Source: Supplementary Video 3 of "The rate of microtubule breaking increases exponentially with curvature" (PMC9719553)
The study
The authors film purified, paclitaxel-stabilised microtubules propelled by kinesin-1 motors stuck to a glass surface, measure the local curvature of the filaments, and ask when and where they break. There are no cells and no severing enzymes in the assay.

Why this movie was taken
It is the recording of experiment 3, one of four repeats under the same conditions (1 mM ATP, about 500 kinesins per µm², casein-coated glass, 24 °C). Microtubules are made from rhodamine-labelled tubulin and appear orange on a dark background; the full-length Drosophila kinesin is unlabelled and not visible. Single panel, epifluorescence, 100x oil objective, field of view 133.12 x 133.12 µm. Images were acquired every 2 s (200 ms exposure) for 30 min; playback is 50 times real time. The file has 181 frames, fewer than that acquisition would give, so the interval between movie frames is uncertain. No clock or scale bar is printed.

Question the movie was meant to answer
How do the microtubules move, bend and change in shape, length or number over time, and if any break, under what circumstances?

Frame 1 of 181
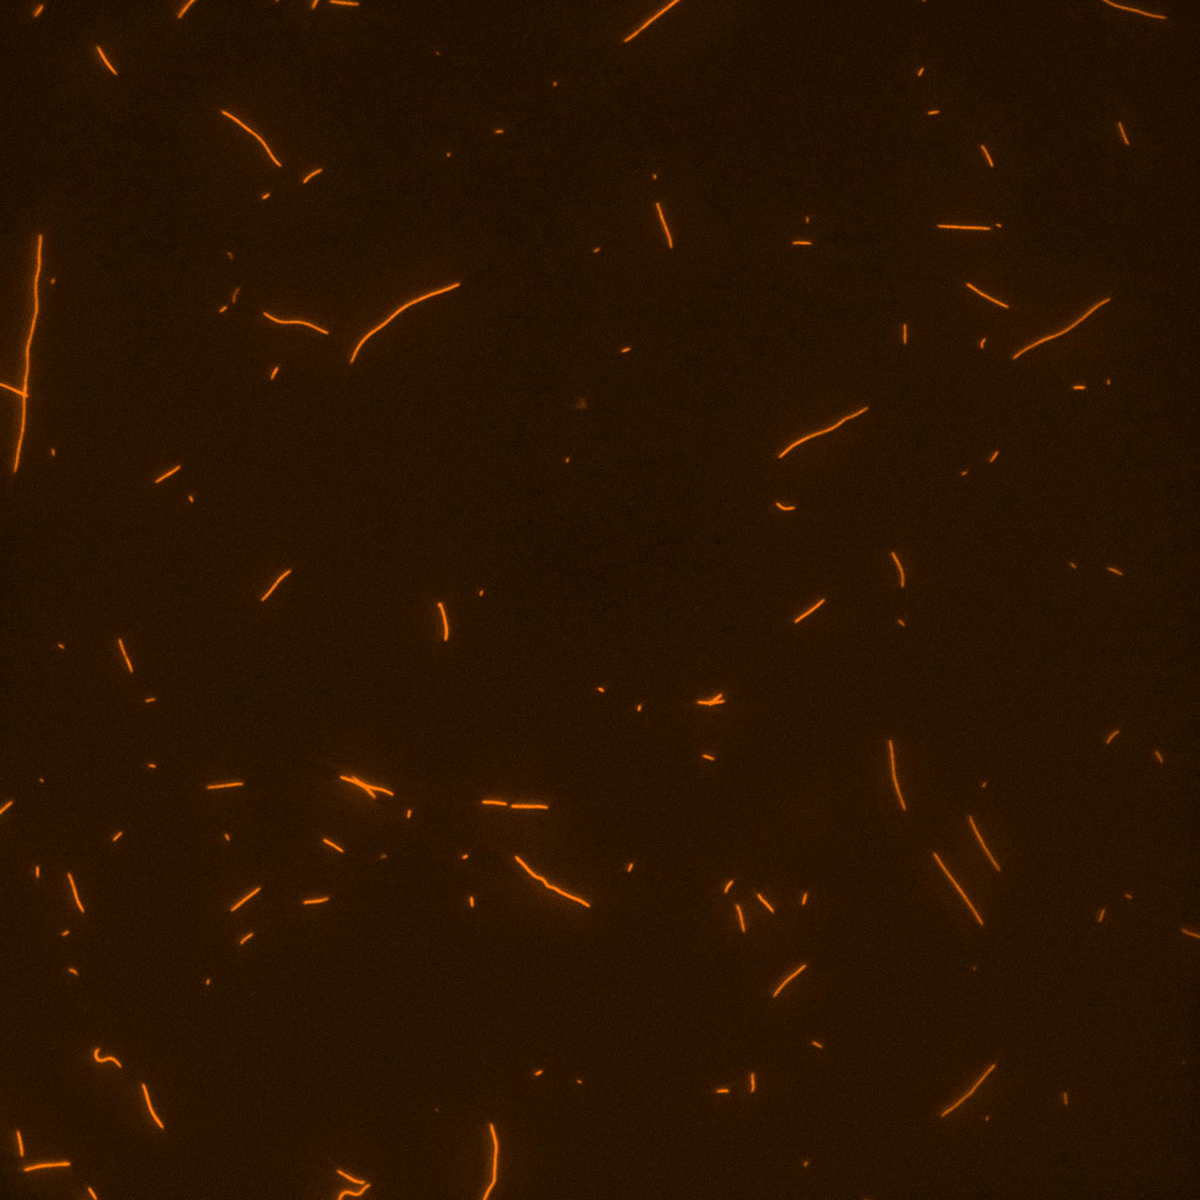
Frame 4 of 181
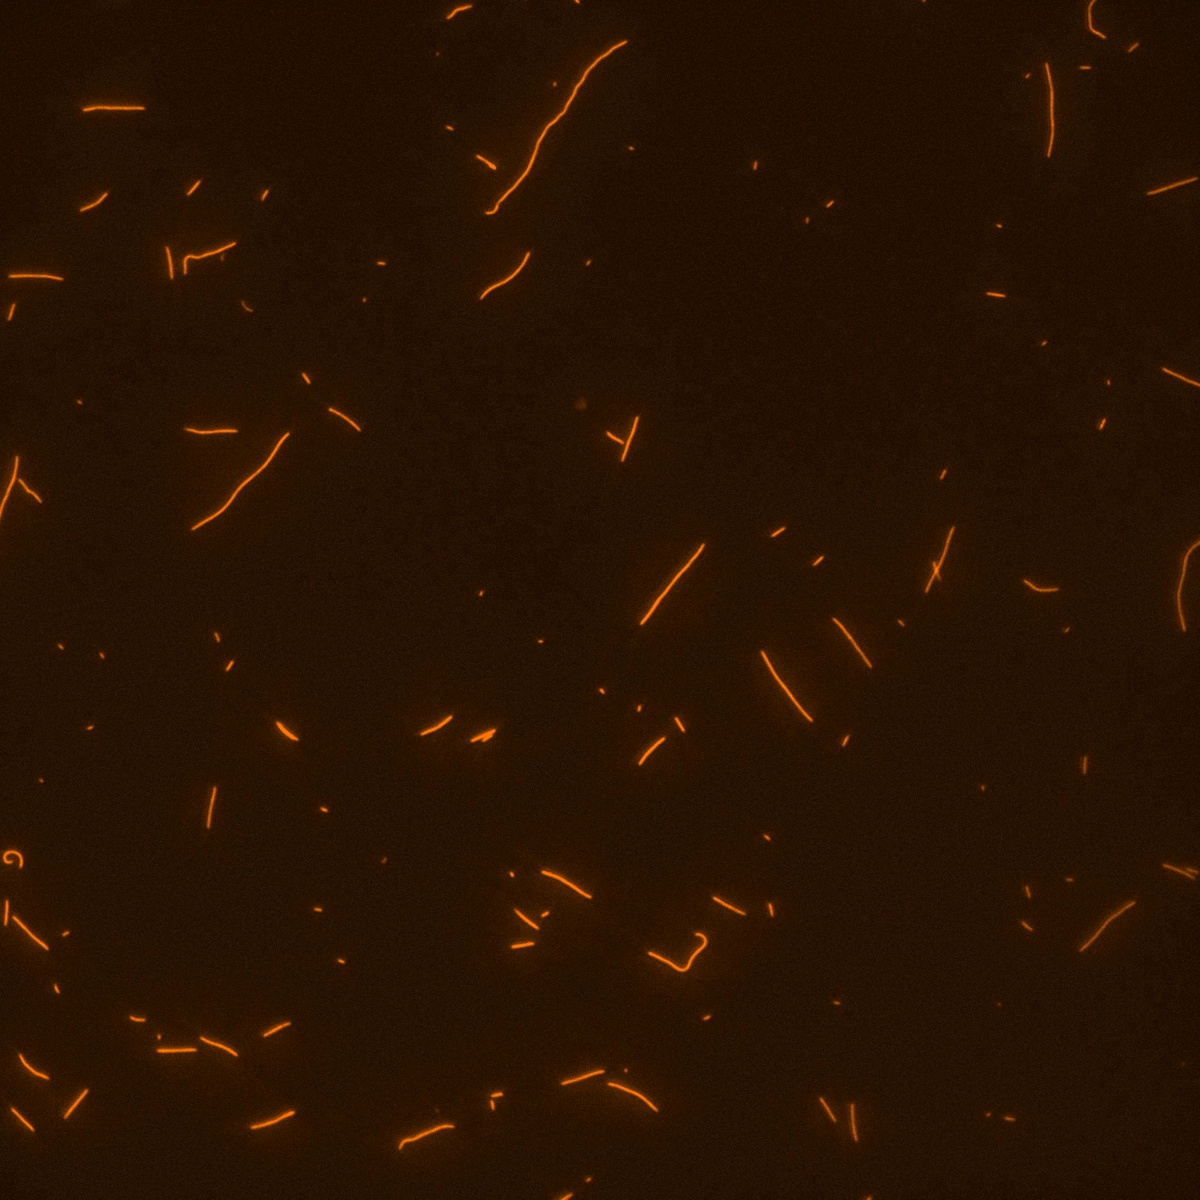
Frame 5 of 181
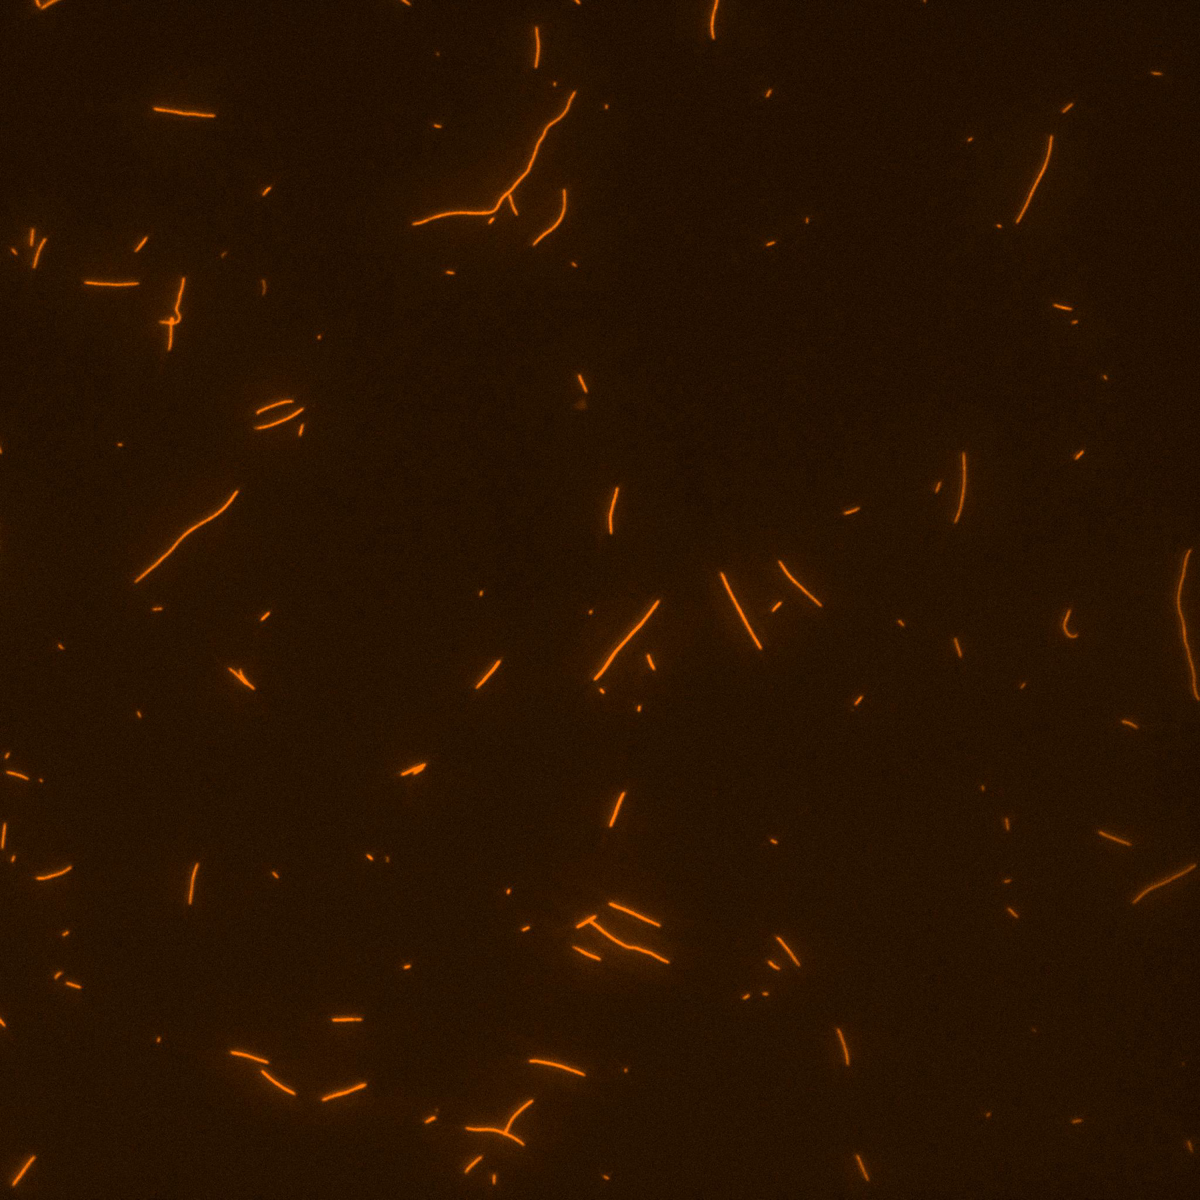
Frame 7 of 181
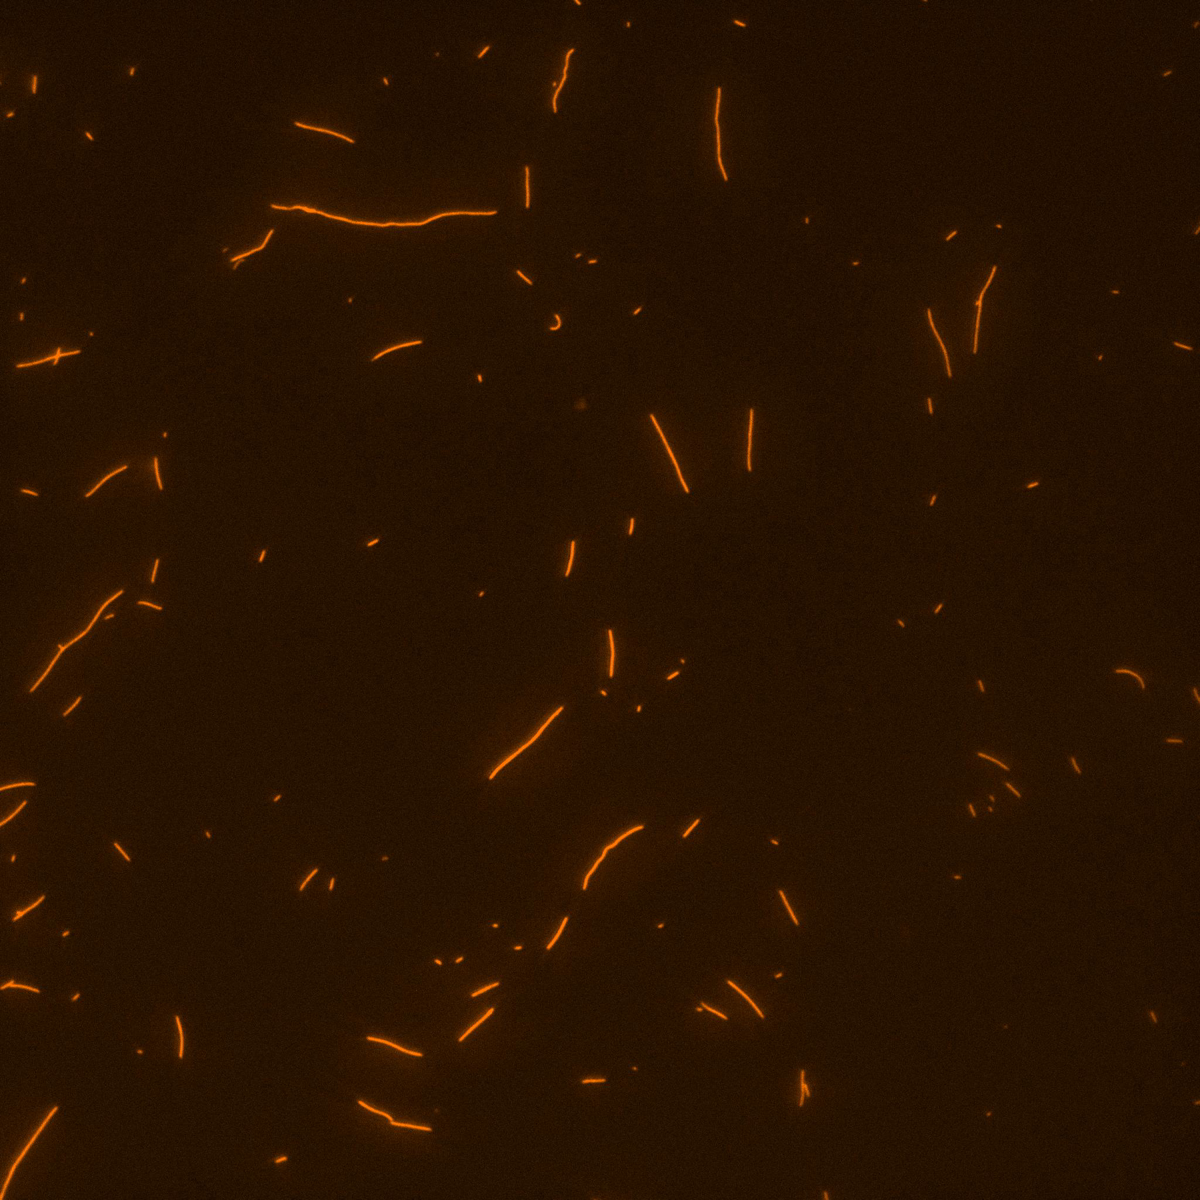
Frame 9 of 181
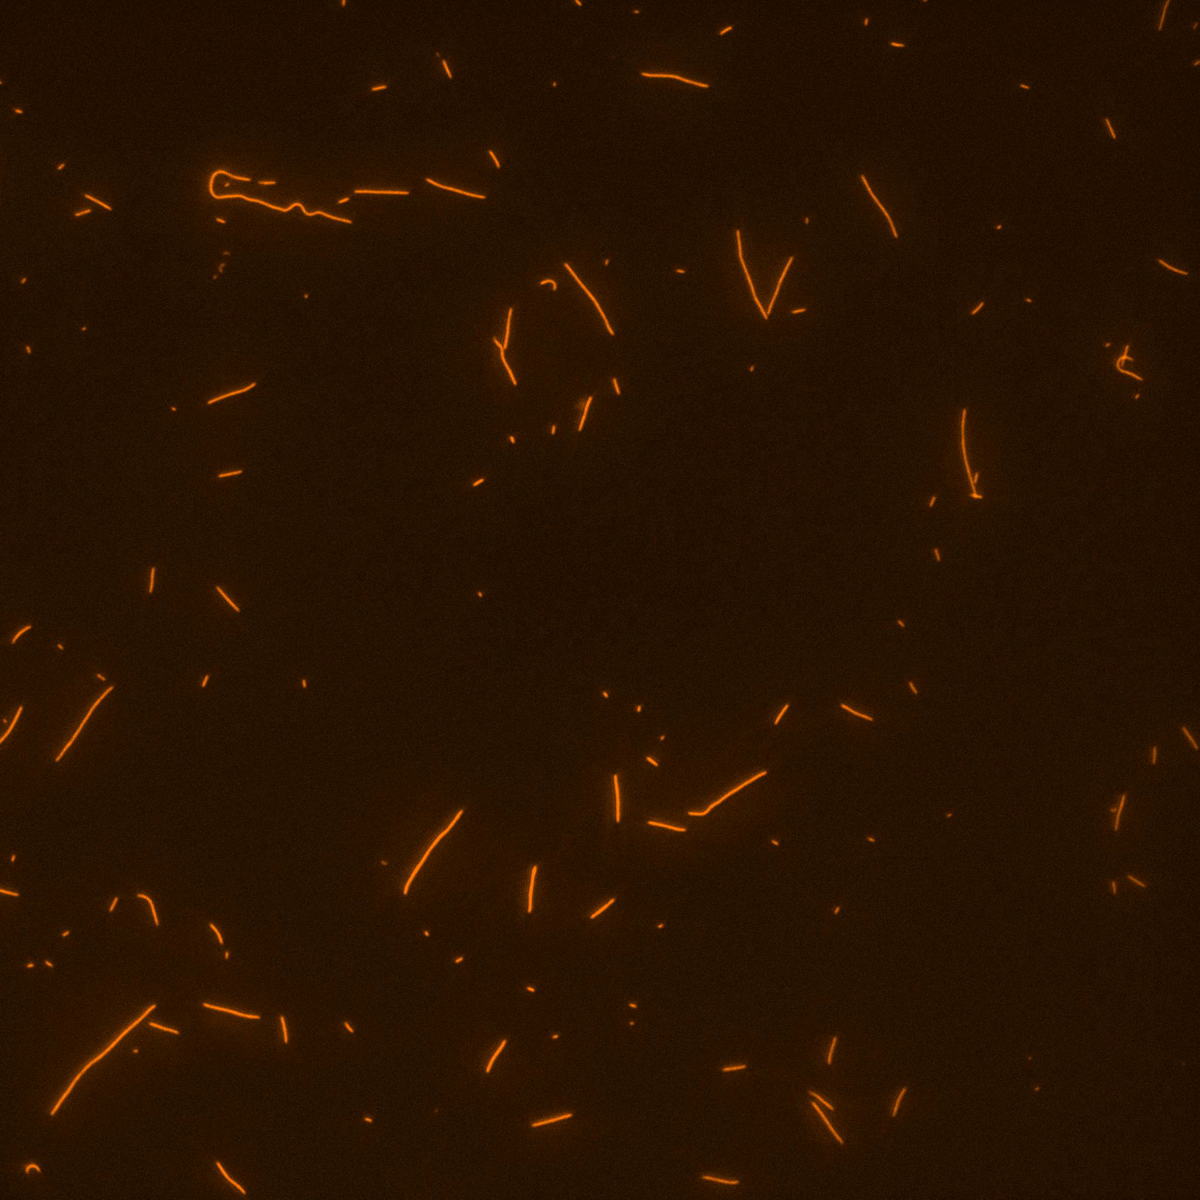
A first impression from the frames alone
Most of the rise in sub-micrometre pieces is accounted for by immobile ones, far more than the traced tip losses supply. Seen in frames (counts from the notes): pieces under 1 µm rise by about 77 per frame (58 to 135) and never-moving specks by about 65 (19 to 84). If nearly all fixed specks are under 1 µm, mobile short pieces rise only from about 39 to 51. Only about half a dozen breaks leaving fixed pieces were traced. Inference: most fixed specks come from another source, such as untraced breaks, mobile fragments that glide in and then become trapped, or landing from solution. The glass would act as a sink that collects short microtubules.

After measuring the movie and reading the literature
Short microtubules stop, wait, then move again
As these filmed microtubules get shorter, more of the smallest pieces sit still on the glass, but as a group they behave like gliding pieces that stop for about a minute and leave again, rather than mainly like snapped tips that never move.

Single specks could not be back-tracked, because the file holds about one image per 10 s, and there is no control without breaking. What follows concerns populations, and the cause of stopping is untested.

The count is right. Pieces under 1 µm rise from 53 to 136 per frame and stationary ones from 22 to 86, three quarters of the rise; mobile short pieces go from 31 to 50. Three of three replicate movies agree (66-77%), and shuffled positions give almost no false tracks.

'Never-moving' is wrong. In the interior 304 stationary tracks start and 247 end, typical dwell is about 70 s, and only 3 of 101 late stationary pieces were there from the start. The first reader compared a few traced breaks with a standing stock, which is the small difference between two large flows.

Most starts behave like gliding pieces coming to rest. A matching, aligned mobile piece precedes 98 of 304 starts, against 23 by chance; allowing for how often the test finds ordinary gliding pieces, this is 74% of starts (interval 55-95%), and 79% or more in the replicates. Ends mirror starts. The 30% of starts without any precursor equal the 32% missed for ordinary gliding pieces. Some starts are merely hops of an existing speck.

Snapped tips matter more than the reader thought, yet remain a minority. Long filaments adjoin 67 of 304 starts but 39 of 247 ends, an excess of about 19. The paper's break positions and its 32 breaks independently suggest about 20 sub-micrometre tips. That is about 6% of starts but about a third of the net gain of 57. Net landing from solution is not supported; balanced landing and detachment is not excluded.

Length dependence is mixed. In the main movie the stationary fraction falls from 0.73 to 0.22 with length, and stopping is eight times rarer for 1.0-1.5 µm than for the shortest pieces; the contrast is about three-fold in two replicates and absent in movie 4. Shortening and increasing numbers explain about 76% of the stationary rise here, but 61, 30 and 79% elsewhere. Longer sticking may add something; at matched dwell age only movie 1 shows a clear drop in release.

So 'mobile fragments that become trapped' is supported, but 'sink' is not: the glass is a leaky trap. A defective-motor tether is only inferred. The paper's text and figures examined do not count short stationary pieces. Pinning by inactive motors is known, and preferential sticking of very short microtubules was noted on kappa-casein. This is a quantified case of a familiar behaviour.

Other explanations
1. Tips snapped from pinned long filaments directly form most fixed specks (about 10% as main source; near certain as a minority). For: long filament within 7 px at 67 of 304 starts, against 39 of 247 ends; difference 0.062 (interval 0.002-0.125), about 19 events. Independently, SI Fig. 2a shows roughly two thirds of pinned breaks (all experiments pooled) lie within 1 µm of the tip; applied to the 32 breaks of experiment 3 that is about 20 tips (my arithmetic). 2 of 24 viewed starts look like snaps. So snaps are about 6% of starts, but about a third of the net gain of 57 interior tracks, and about three times the reader's half dozen. Against as main source: overlap by passing filaments is equally common at ends in movies 1 and 2 (differences 0.006 and 0.011; movie 4 0.074, interval includes 0).
2. Landing from solution (about 10%). For: dim specks often lack a precursor (61% of the dimmest), where the test is weakest. Against: no-precursor starts do not exceed test misses, and starts without precursor match ends without successor (30/32, 34/30, 26/26, 21/20%); unbound filaments were washed out. Balanced landing and detachment is not excluded.
3. Artefact: focus, drift, bleaching, chance links (under 5%). Against: 0-2 false tracks in shuffled controls, four movies.
4. Surface or motor ageing makes pieces stay longer (about 25% as a contributor). For: late release is lower for 0.3-0.6 µm pieces in all four movies (0.069 to 0.042, 0.069 to 0.036, 0.065 to 0.031, 0.072 to 0.041). Against: speed unchanged; a mixture of short and long dwells would do the same; at matched age (5-20 frames) 48/580 to 53/726, 15/142 to 16/489, 11/144 to 21/356, 10/243 to 11/232: clear drop only in movie 1.

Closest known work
Nearest, opened: PMC3108588: on kappa-casein 'very short microtubules either remained stuck to the surface or exhibited motility for a very short period of time before going into solution'. Same: very short microtubules stick preferentially. Left as new: counts over time, a pool that exchanges with gliding pieces, on the source paper's casein surface.
PMC9719553 (source, opened): pinning by defective kinesin and release of long filaments; no short-piece census.
PMC5524339 (passages opened): actin moves intermittently with 0.01% non-motile myosin. Same: stop-and-go from rare non-motile motors. Differs: actin-myosin.
PMC12056559 (passages opened): states that inactive motors or surface defects pin filaments; simulations.
PMC6510761 (keyword passages opened): kinesin attachment times; nothing on stuck filaments found.
PMC6494787, PMC8866476, PMC5522458: abstracts only.
From memory, untested: studies of mixed active and inactive kinesin-1, and of microtubule detachment in gliding assays; my searches did not return them, so novelty may be overstated.

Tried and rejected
First segmentation too slow. 3 px linking splits hopping specks and inflates starts (355 vs 304); repeated at 11 px with the same result. Equilibrium formula for the fixed fraction rejected as circular. Permanent trap sites: re-occupation 19 vs 7, 12 vs 3, 5 vs 2, 17 vs 2, few tracks. Ageing: only movie 1 after matching dwell age. General eight-fold length effect withdrawn: main movie only. Hand reading of 24 starts was unblinded: about 11 hops or creep, about 10 with a plausible incoming piece, 2 snaps, 1 unclear.

